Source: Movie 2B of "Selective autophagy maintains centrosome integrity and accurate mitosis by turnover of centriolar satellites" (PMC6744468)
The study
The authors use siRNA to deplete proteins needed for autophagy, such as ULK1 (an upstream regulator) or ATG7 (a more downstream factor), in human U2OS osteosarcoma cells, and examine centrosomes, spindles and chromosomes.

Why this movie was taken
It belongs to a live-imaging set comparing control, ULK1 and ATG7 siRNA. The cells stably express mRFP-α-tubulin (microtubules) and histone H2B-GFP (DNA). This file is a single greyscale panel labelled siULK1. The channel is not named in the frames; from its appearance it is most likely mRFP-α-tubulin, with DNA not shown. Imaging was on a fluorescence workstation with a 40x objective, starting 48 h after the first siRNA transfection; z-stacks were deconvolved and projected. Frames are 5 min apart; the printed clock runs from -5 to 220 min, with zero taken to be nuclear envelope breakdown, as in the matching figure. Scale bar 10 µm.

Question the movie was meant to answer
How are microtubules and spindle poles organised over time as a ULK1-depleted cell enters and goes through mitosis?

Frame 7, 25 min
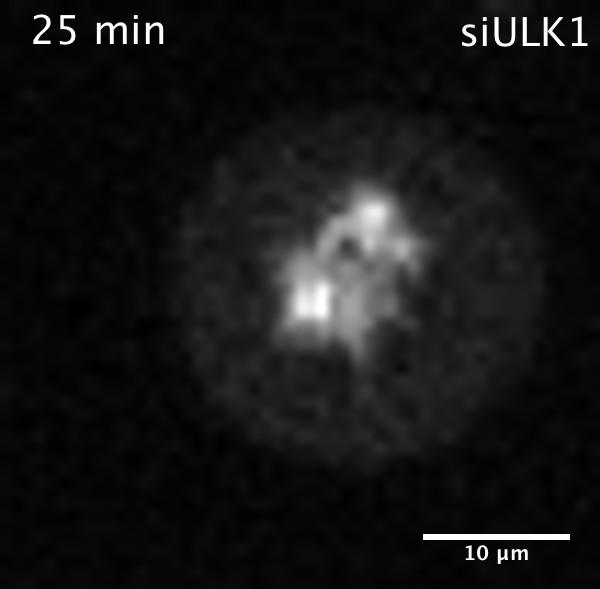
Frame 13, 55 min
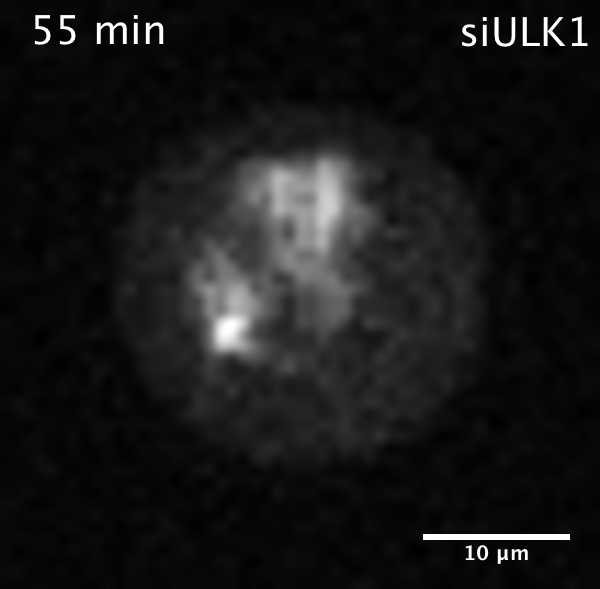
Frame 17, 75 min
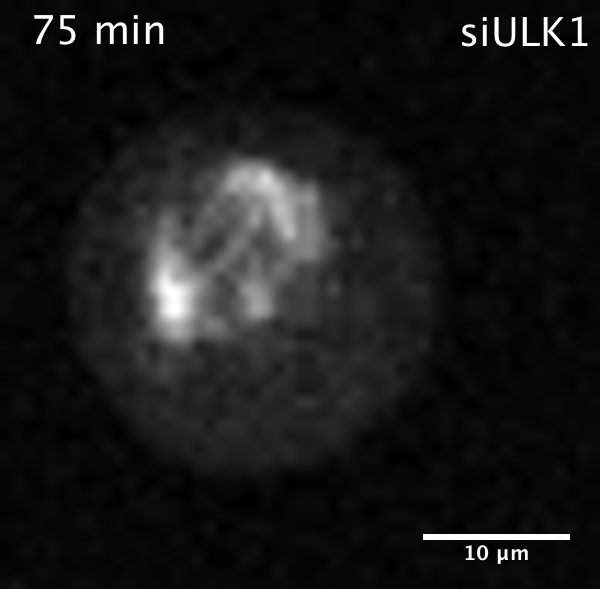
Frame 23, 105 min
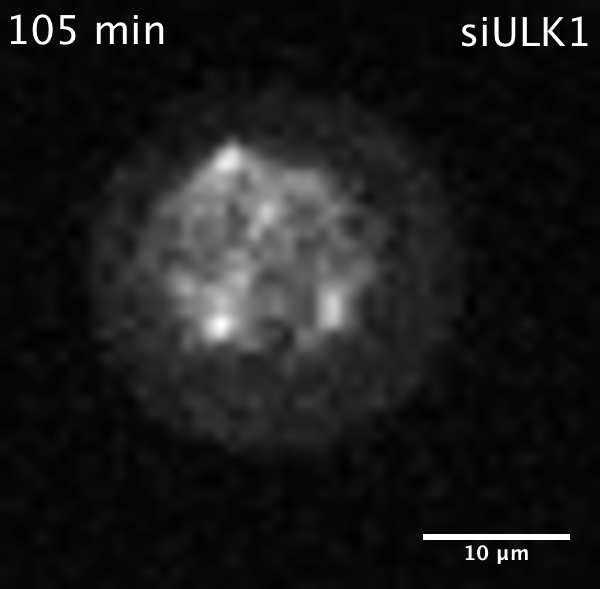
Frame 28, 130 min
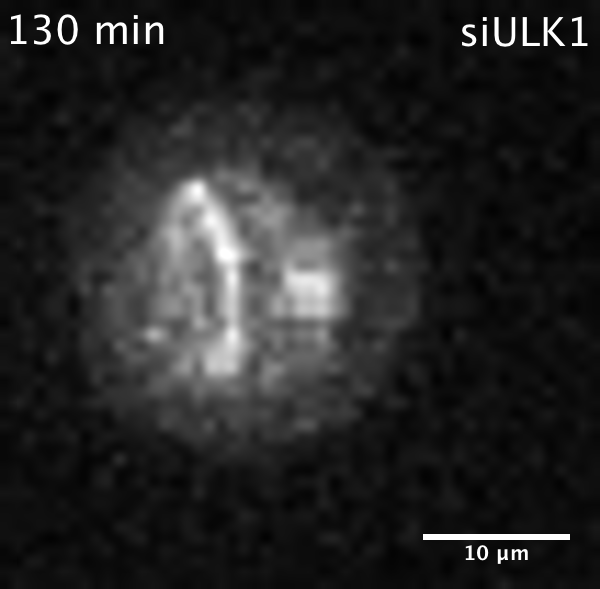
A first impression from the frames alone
A possible precursor of the third pole is present from about 40 min, well before three clear foci at 105 min. Seen: a smaller microtubule concentration or branch end recurs on the same side of the lower pole. It is a Y-shaped branch at 40 min, a dim column or V at 45 to 50 min, an extension at 55 min, a bundle end at 65 to 70 min and a compact dim focus at 75 min, before the clear third focus at 105 to 110 min. The notes describe several of these separately but do not link them. Inference: if they are one organiser, the extra site existed within the first hour. That weakens the idea that prolonged arrest created it by splitting a pole, and favours an extra centrosome or loose pericentriolar material present from early on. Caveat: some frames are missing from the sheets, the structure is not obvious at 85 to 95 min, and kinetochore-bundle ends could look similar.

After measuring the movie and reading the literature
Chromosome gap precedes third spindle focus
In one ULK1-depleted cell a gap in the chromosomes opens about 40 minutes into mitosis on the side where a third spindle focus appears at 105 minutes, but the gap holds little microtubule signal until about 100 minutes, so an early precursor of that pole is not shown.

The tests this claim needs most, three-dimensional tracking and live centrin or pericentrin imaging, cannot be run on these projected movies. The tests that could be run do not establish an early pole.

The reader proposed that small microtubule densities beside the lower pole, from about 40 min, are one precursor of the third focus at 105 min. The densities exist but are not one trackable object. A pole tail and a separate column coexist at 40-45 min. No right-side maximum is detected at 50-55 min, and none near the lower pole at 85 min. The 105 min focus lies 3.2 µm from the previous candidate while a weak maximum stays near the old place. Chains can be drawn from unrelated maxima as well.

Movie 2A shows the DNA of this same cell. A gap opens in the right or lower-right of the chromosomes at about 40 min and is the deepest gap in 12 of 14 frames from 35 to 100 min, or 10-13 across settings. It persists beyond a random-rotation null (p=0.0002), although any slowly turning chromosome mass would. Its side agrees with the later focus, but that sector covers 43% of non-polar angles. Most importantly, tubulin inside it is low: 0.4-2.8 standard deviations above distant cytoplasm at 40-95 min, sometimes below comparison areas, then 3.0 at 100 min and 5.9 at 105 min. Blob contrast jumps from 17 to 52 at the same step.

I therefore prefer a reading in which transient bundle ends lie near an existing gap and microtubules gather there at about 100-105 min (about 50%). A weakly focused early polar region remains possible (about 35%), since gap tubulin exceeds comparison areas in most early frames. The siATG7 cell does not repeat the lag: its sector opens at 45 min and the authors' arrows begin at 50 min. The control has mainly two gaps, with more in single frames.

Whether the third site is an extra centrosome or loose pericentriolar material is untested. Two foci before breakdown and the paper's fixed-cell categories lean toward fragmentation. A late focus does not prove that arrest caused it. The source already reports rapid pole fragmentation after ULK1 depletion; its figure of this cell omits the times between 35 and 155 min. Figure 2 has no tubulin. CENP-W depletion gives a similar extra pole in live HeLa cells. What remains new is only the order of gap and focus in one cell. Distances are uncertain by about a third, because the two movies print different scale bars for the same pixels.

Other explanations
1) Early third polar region, weakly focused, sharpening at 105 min: about 35%. For: persistent gap and slight tubulin excess in most frames. Against: near-background signal in several frames, 43% chance side match, weakest link at 85-95 min, and no hour-long lag in siATG7 (0 of 1).

2) One discrete organiser present throughout, the reader's strict form: about 8%. For: a turning spindle could hide it in projection. Against: two simultaneous candidates, the 3.2 µm jump, and the earlier maximum persisting at 105 min.

3) Pole splitting caused by long arrest: about 7%. For: the sharp focus is late. Against: the paper describes rapid fragmentation after breakdown and negligible centriole disengagement, in population data not this cell.

Fragment or extra centrosome cuts across these and is untested here. For a fragment: two foci at -5 min and the fixed-cell categories. For an extra centrosome: about 20% of multipolar ULK1/ATG7 cells in the paper; clustered centrosomes would not be resolved.

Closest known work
PMC4198083 (CENP-W, opened) is nearest: live H2B/tubulin HeLa cells start bipolar, a supernumerary pole appears at 36 min in its example, about 40% fragment within 2 h, and timing is used to argue against cohesion fatigue. Same: extra pole during live DNA and tubulin imaging. Different: protein, cell line, kinetochore-force explanation.

PMC6744468 (source, opened): early fragmentation after ULK1/ATG7 loss, without tracing this site.

PMC5473638 (autophagy and Cep63, opened): extra centrosomes in MEFs after autophagy loss, including Ulk1 silencing; passages read show no live pole tracking.

PMC2719800 and PMC3149067: abstracts only.

Left as new: the order, chromatin gap then tubulin focus, in one cell.

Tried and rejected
Linking tubulin maxima: not diagnostic (its output was cut before the wider gates). Counting maxima: 3-13 per frame in this cell, so finding one in a chosen region is weak evidence; the control used an assumed cell size. DNA at candidate points: 12-95th chromatin percentile before 105 min. My earlier use of the brightest DNA-free pixel as 'tubulin in the gap' (0.33-0.87) is withdrawn as support: it can take blur from bundles at the edge, and the median test gives near-background values. Missing frames were all viewed from 30 to 135 min and give no clear track. Not possible here: 3D tracking in the original stacks, or centrin and pericentrin markers.

